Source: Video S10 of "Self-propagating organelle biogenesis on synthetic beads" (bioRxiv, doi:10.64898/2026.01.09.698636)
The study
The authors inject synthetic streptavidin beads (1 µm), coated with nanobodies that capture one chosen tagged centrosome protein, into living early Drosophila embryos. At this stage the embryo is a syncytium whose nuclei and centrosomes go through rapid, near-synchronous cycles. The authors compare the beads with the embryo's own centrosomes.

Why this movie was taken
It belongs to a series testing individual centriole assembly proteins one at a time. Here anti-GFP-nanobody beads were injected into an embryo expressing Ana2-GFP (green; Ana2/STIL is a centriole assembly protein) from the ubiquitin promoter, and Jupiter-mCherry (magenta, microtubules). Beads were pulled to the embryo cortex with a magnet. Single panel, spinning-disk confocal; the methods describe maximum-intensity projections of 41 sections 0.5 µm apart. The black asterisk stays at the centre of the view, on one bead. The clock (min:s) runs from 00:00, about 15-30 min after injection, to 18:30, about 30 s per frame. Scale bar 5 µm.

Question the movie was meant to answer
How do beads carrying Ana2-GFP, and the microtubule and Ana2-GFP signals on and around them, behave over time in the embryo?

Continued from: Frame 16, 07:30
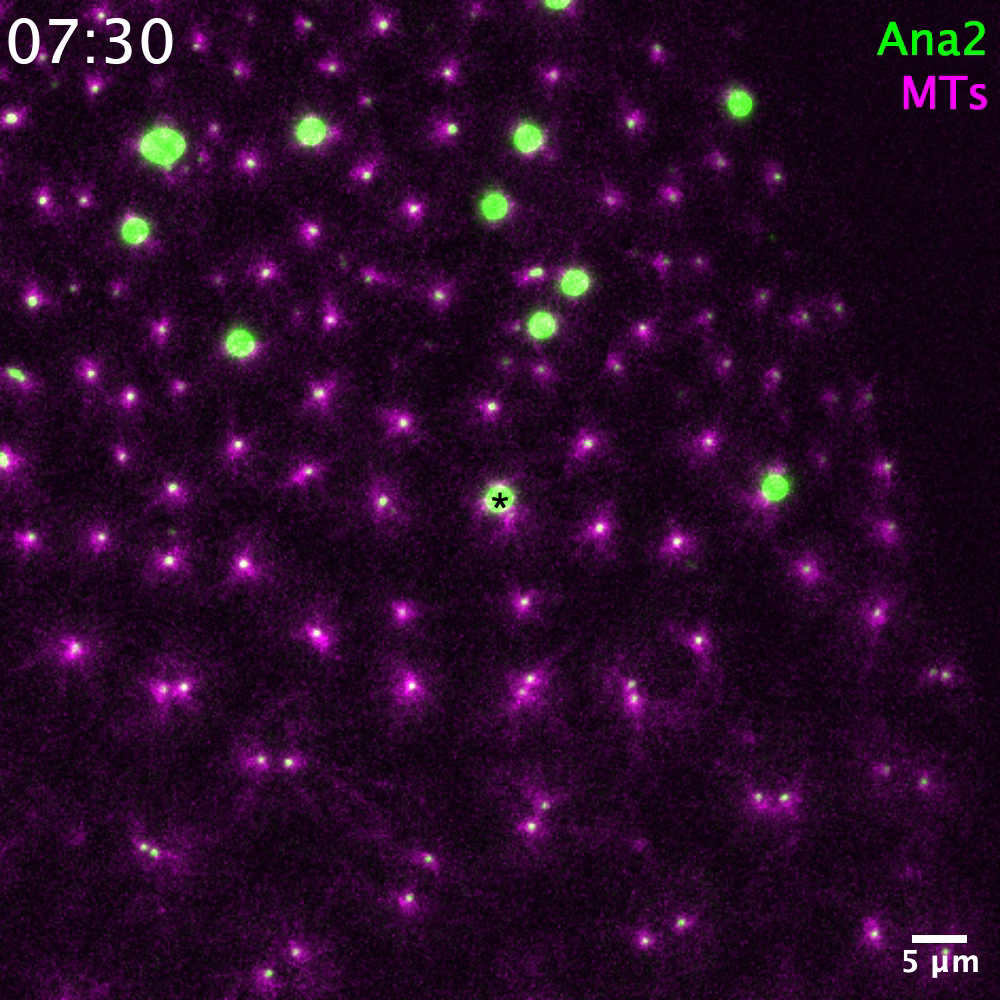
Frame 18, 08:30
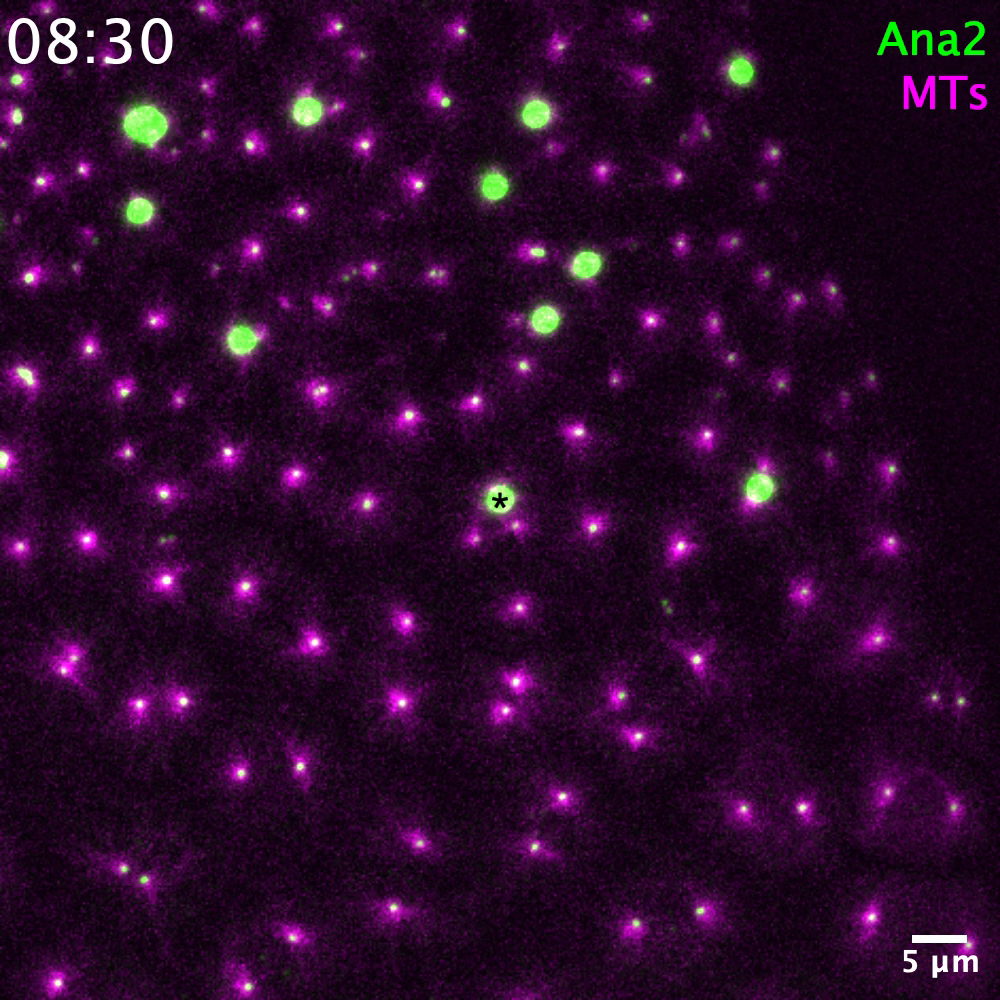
The embryo's sister centrosomes are now moving apart, probably around re-formed interphase nuclei. Near the former spindles, many Ana2-marked pairs go from about 2.5-4 to 5.5-6.5 µm apart in 60 s. One pair flanks a dark, microtubule-rimmed space, probably a nucleus. In other fly embryo studies, dynein and cortical actomyosin contribute to this separation (PMC3069073).

Free centrosomes farther away follow later: their asters become brighter and more compact, and a few single Ana2 foci among the beads resolve into close doublets. Disengagement there is probably delayed rather than blocked.

The reference bead's lopsided halo resolves into two small asters with faint Ana2 signal, which emerge at 08:00 and lie about 3-4 µm from the bead by 08:30. The bead keeps a halo of its own after they leave, so its surface organises microtubules in addition to these. They most simply look like centrosome-like particles formed on the bead and released, as bead-shed particles are in the paper's movie of Sas-6/Ana2 beads; a splitting centrosome previously hidden against the bead is less likely. Two other beads also have discrete Jupiter patches at their edges. The small Ana2 body, with its aster, moves from about 3.5 to 4.5 µm from its bead, weakening the case for a fixed tether.

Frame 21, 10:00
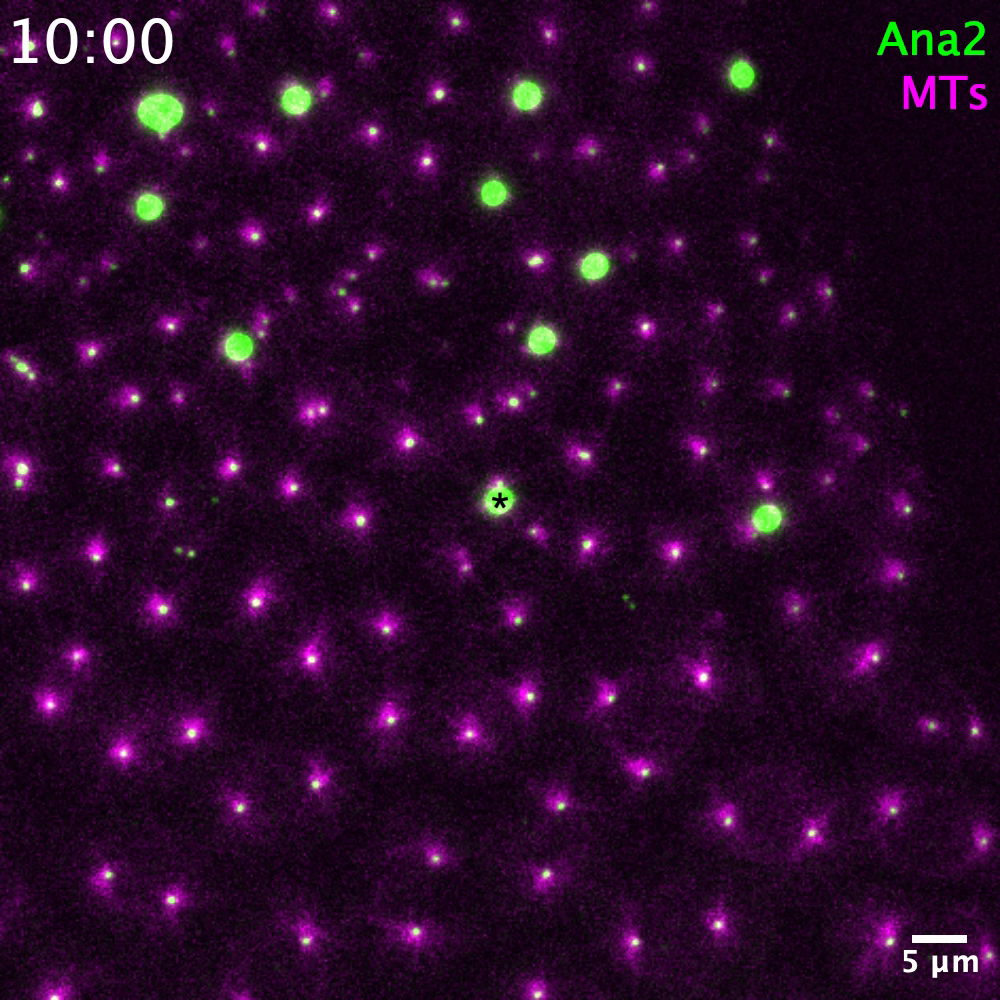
The embryo is in interphase and its sister centrosomes keep separating, with the latest pairs catching up. Ana2 pairs that were about 2-4 µm apart reach roughly 5-6.5 µm, and leading pairs reach about 7-9 µm. Faint microtubule rims between some pairs probably outline growing nuclei. Among the beads, free Ana2 doublets stay within about 2 µm, so without a nucleus to move around, disengagement probably leads only slowly to separation.

The two asters from the reference bead move about 4 to 7.5 µm apart, like separating sisters, and are now about 4.5 and 7 µm from the bead. Another Jupiter patch with an Ana2 focus then appears on its opposite edge. Two more beads show similar structures leaving: one aster stands about 3.5 µm clear, and a close Ana2 pair lies beside the other. Repetition makes chance contact less convincing and favours bead-associated assembly and release, though trapped centrosomes remain possible.

Two Ana2 pairs lack detectable asters, so Ana2 foci alone do not ensure microtubule organisation.

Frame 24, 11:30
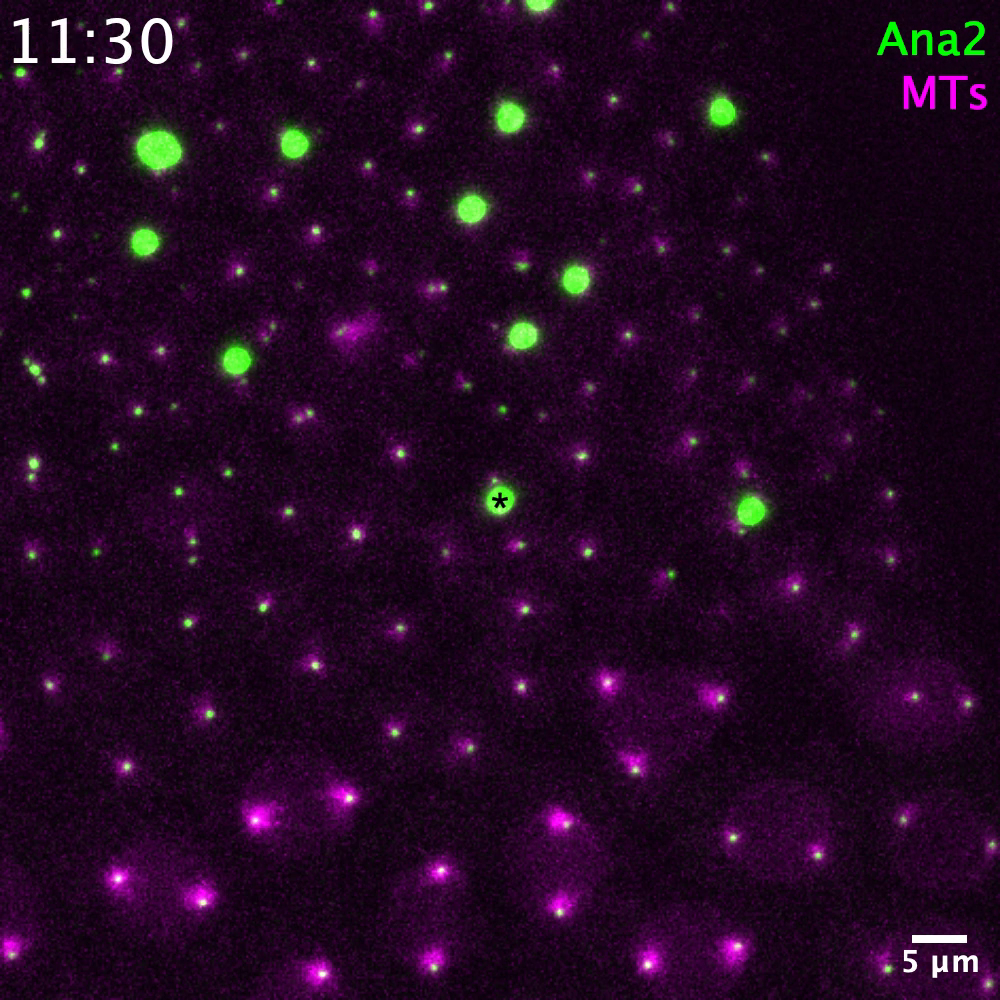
The embryo is entering its next mitosis, about 9 min after the previous entry. From 10:30 Jupiter-mCherry fills the nuclear spaces, probably as envelopes become permeable, while interphase asters shrink. By 11:30 many nucleus-associated poles brighten abruptly, probably as centrosomes complete mitotic maturation, while nuclei nearest the embryo's edge lag; bipolar spindles have not yet formed.

One nucleus has three Ana2-marked centrosomes, about 8-10 µm apart. It descends from the daughter that kept the captured centrosome: that centrosome and the two sisters of the neighbouring pole can be followed through interphase to these three positions. The captured centrosome has thus become a working part of this nucleus.

Free centrosomes again lose much of their asters but keep Ana2, some as nearly bare foci. The two asters that left the reference bead shrink likewise, so they obey the same cycle. One exception is a cluster whose asters merge into an elongated microtubule patch, perhaps around stray chromatin.

The Ana2 beads' Jupiter halos fall by nearly half in step, while an Ana2 focus with weak Jupiter signal remains beside the reference bead. Inward drift of beads recurs, suggesting cycle-linked flow.

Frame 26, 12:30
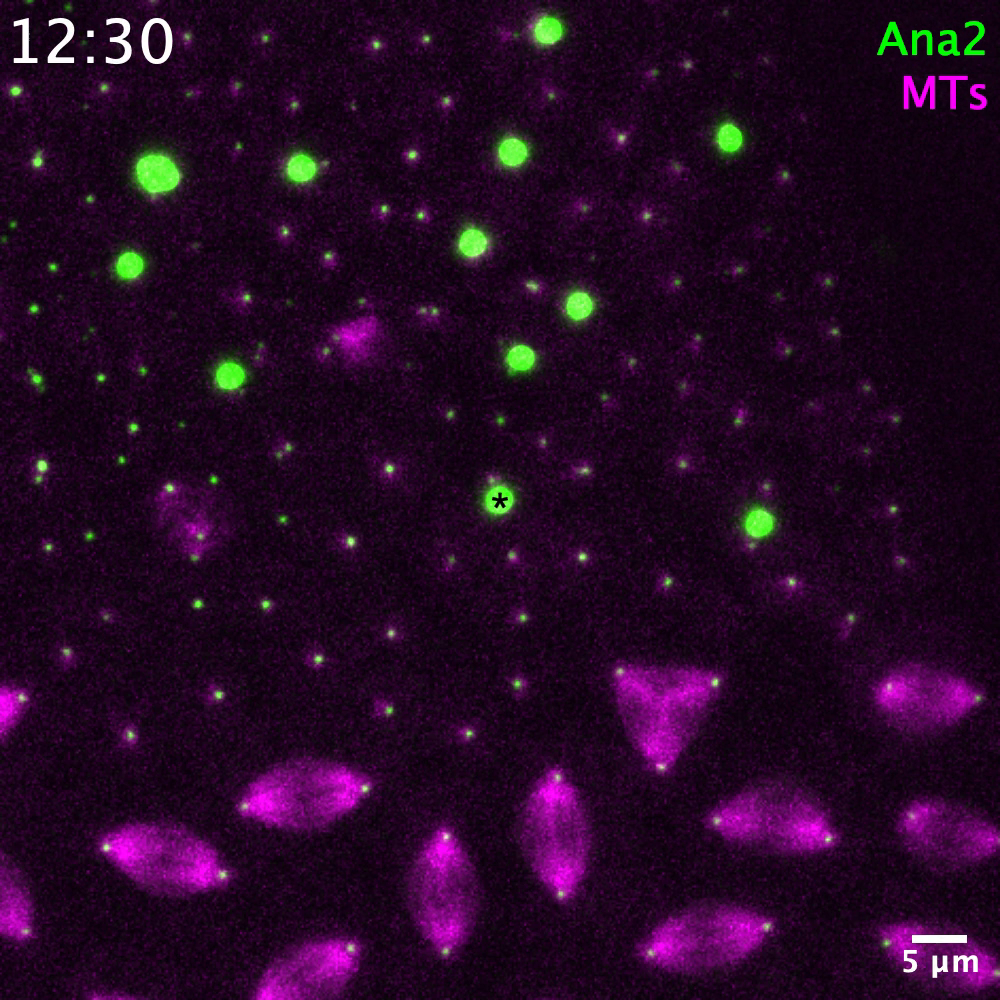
The embryo's nuclei have entered mitosis fully: those nearest the first-activated poles have bipolar spindles by 12:00, the others by 12:30, so spindle assembly spreads as a wave. In the leading spindles, Ana2-marked poles move from about 8 to 11 µm apart as Jupiter-mCherry fills the bodies, probably marking prometaphase to early metaphase.

The nucleus with three centrosomes builds a tripolar spindle, its arms meeting centrally and poles still about 9 µm apart. The centrosome captured in the last mitosis, then drawn in beside a pole, now forms a full pole. It probably can because it has flanked the nucleus since interphase and started well spaced from the other two.

Free centrosomes shrink to nearly bare Ana2 foci. Two exceptions are the existing microtubule patch, now denser, and a second network emerging from a faint haze around several foci. Both probably contain stray chromatin or a damaged nucleus, so this zone is not entirely nucleus-free.

The Ana2 beads again gain no mitotic asters; the reference bead keeps its adjoining focus. Beads and spindles converge by about 3 µm, repeating the previous mitosis.

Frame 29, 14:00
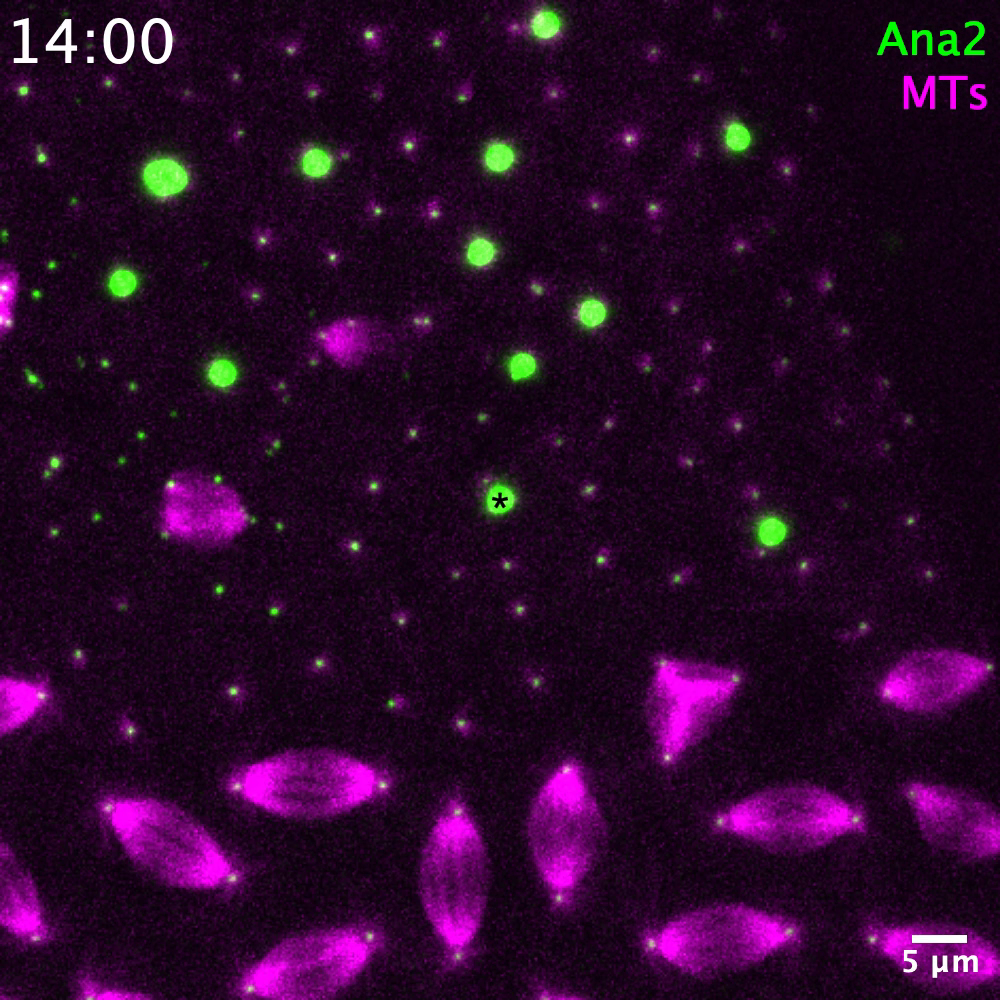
The nuclear spindles are maturing through metaphase, the leading ones probably reaching anaphase onset. Their Ana2-marked poles move from about 10-11 to 12-13.5 µm apart, while Jupiter-mCherry concentrates toward the poles and leaves a dimmer middle crossed by bundles. Sliding and poleward microtubule flux probably drive this; with chromosomes unlabelled, segregation cannot be confirmed.

The tripolar spindle becomes lopsided as two poles close from about 8.5 to 7 µm and Jupiter strengthens. Partial clustering of those two poles is possible, but tilting could also contribute.

Among the beads, the faint haze thickens into a microtubule mass about 7.5 µm wide, with several Ana2 foci around its edge. This favours delayed assembly around stray chromatin or a damaged nucleus, with too many poles to settle into a bipolar spindle. The other patch stays compact.

Most free centrosomes keep only weak asters. The Ana2 beads still gain none, though the reference bead retains its adjoining focus. Bead convergence has largely stopped.

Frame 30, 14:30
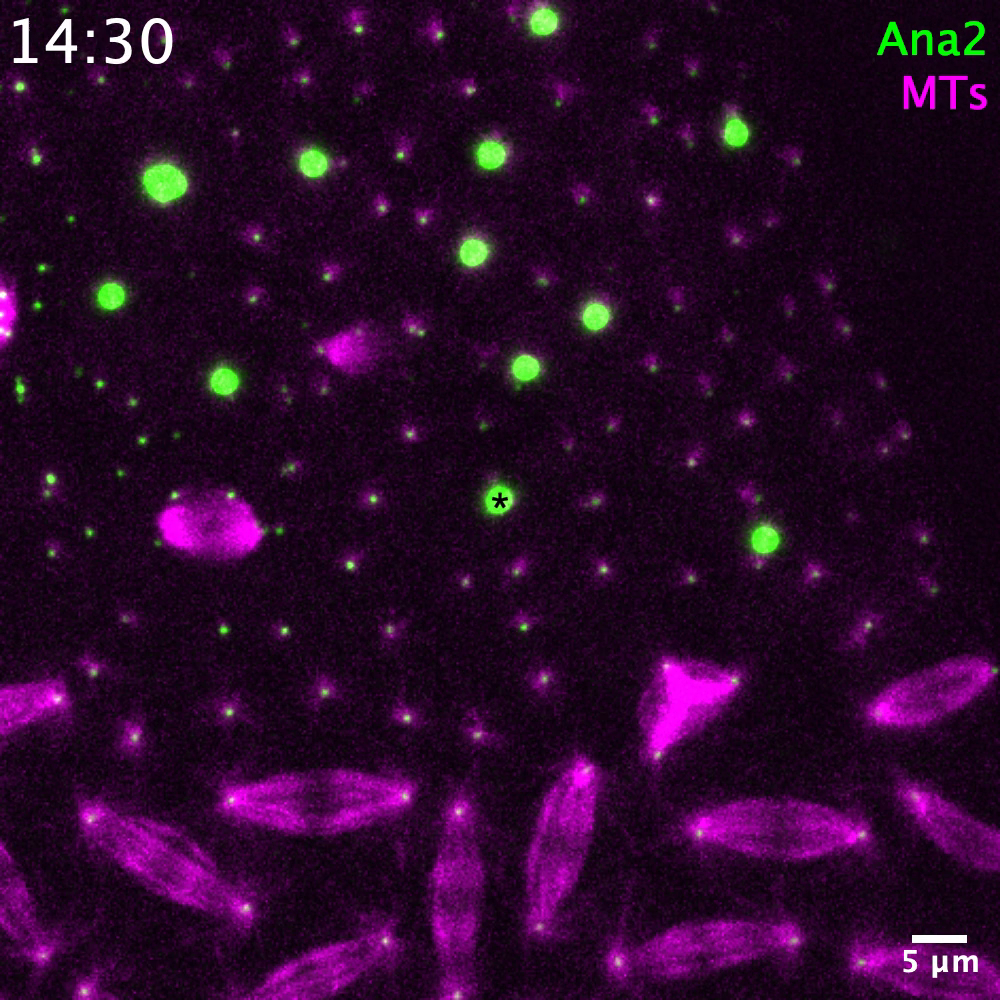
The normal nuclei have entered anaphase, about 9.5 min after the last one. Their Ana2-marked poles move from about 12-13.5 to 15-16 µm apart in 30 s, as the bodies narrow and the bright Jupiter-mCherry near the poles thins into long bundles. Probably cyclin destruction is allowing kinesin-5-like sliding to drive elongation.

The tripolar spindle does not follow: its poles stay about 6-10 µm apart and its Jupiter signal intensifies. It may be delayed by faulty chromosome attachments, or three-way geometry may prevent elongation. The mass among the beads becomes bipolar, with two dense lobes about 9.5 µm across, so I was wrong that extra poles would prevent this. Several Ana2 foci remain off its axis, so chromatin and motors probably shape it as much as centrosomes do.

Free centrosomes near the spindles regrow slightly larger asters, while several foci near the mass stay almost bare. The Ana2 beads still form no full asters, though one near the far edge shows a clearer Jupiter patch on one side. The focus beside the reference bead is no longer clearly resolved.

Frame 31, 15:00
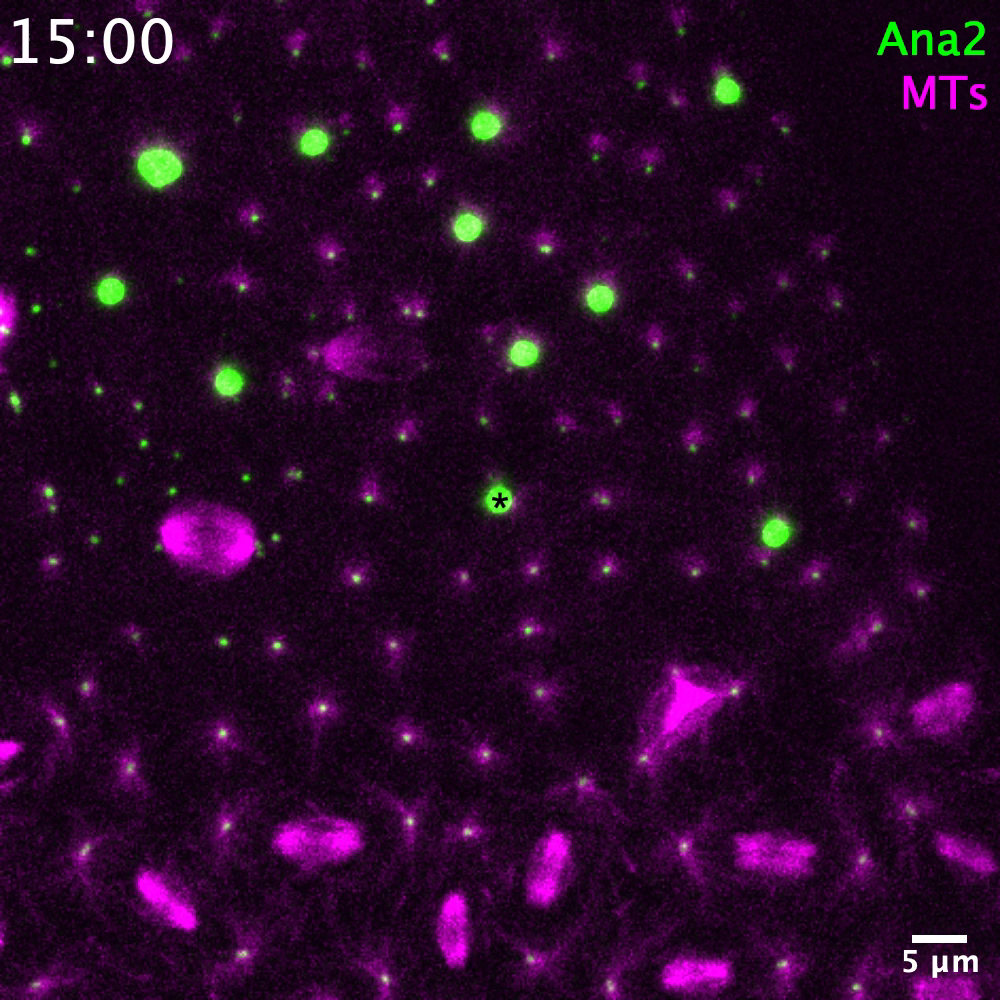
The normal nuclei have reached late anaphase. Within 30 s their pole-side microtubules disappear, leaving Jupiter-rich central spindles about 7-8 µm long between detached Ana2-marked centrosomes, whose long, curved astral microtubules now spread. The poles part only slightly, from about 15-16 to 16-17 µm, so elongation is slowing. Falling Cdk1 activity is probably stabilising antiparallel bundles and letting asters regrow.

The tripolar spindle now begins to follow: its arms thin, especially toward the most distant pole, leaving a dense central core. It was therefore delayed rather than immune to mitotic exit. The bipolar mass among the beads instead swells slightly without lengthening, while the small patch extends a faint, one-sided fan. A late exit wave, checkpoint signalling or damaged chromatin could explain their lag.

Free centrosomes near the spindles enlarge asters, while many foci around the mass stay bare. The Ana2 beads gain no full asters, though one has a distinct Ana2 focus with Jupiter at its edge. Beads and spindles again spread apart, by up to about 4 µm, supporting cycle-linked flow.

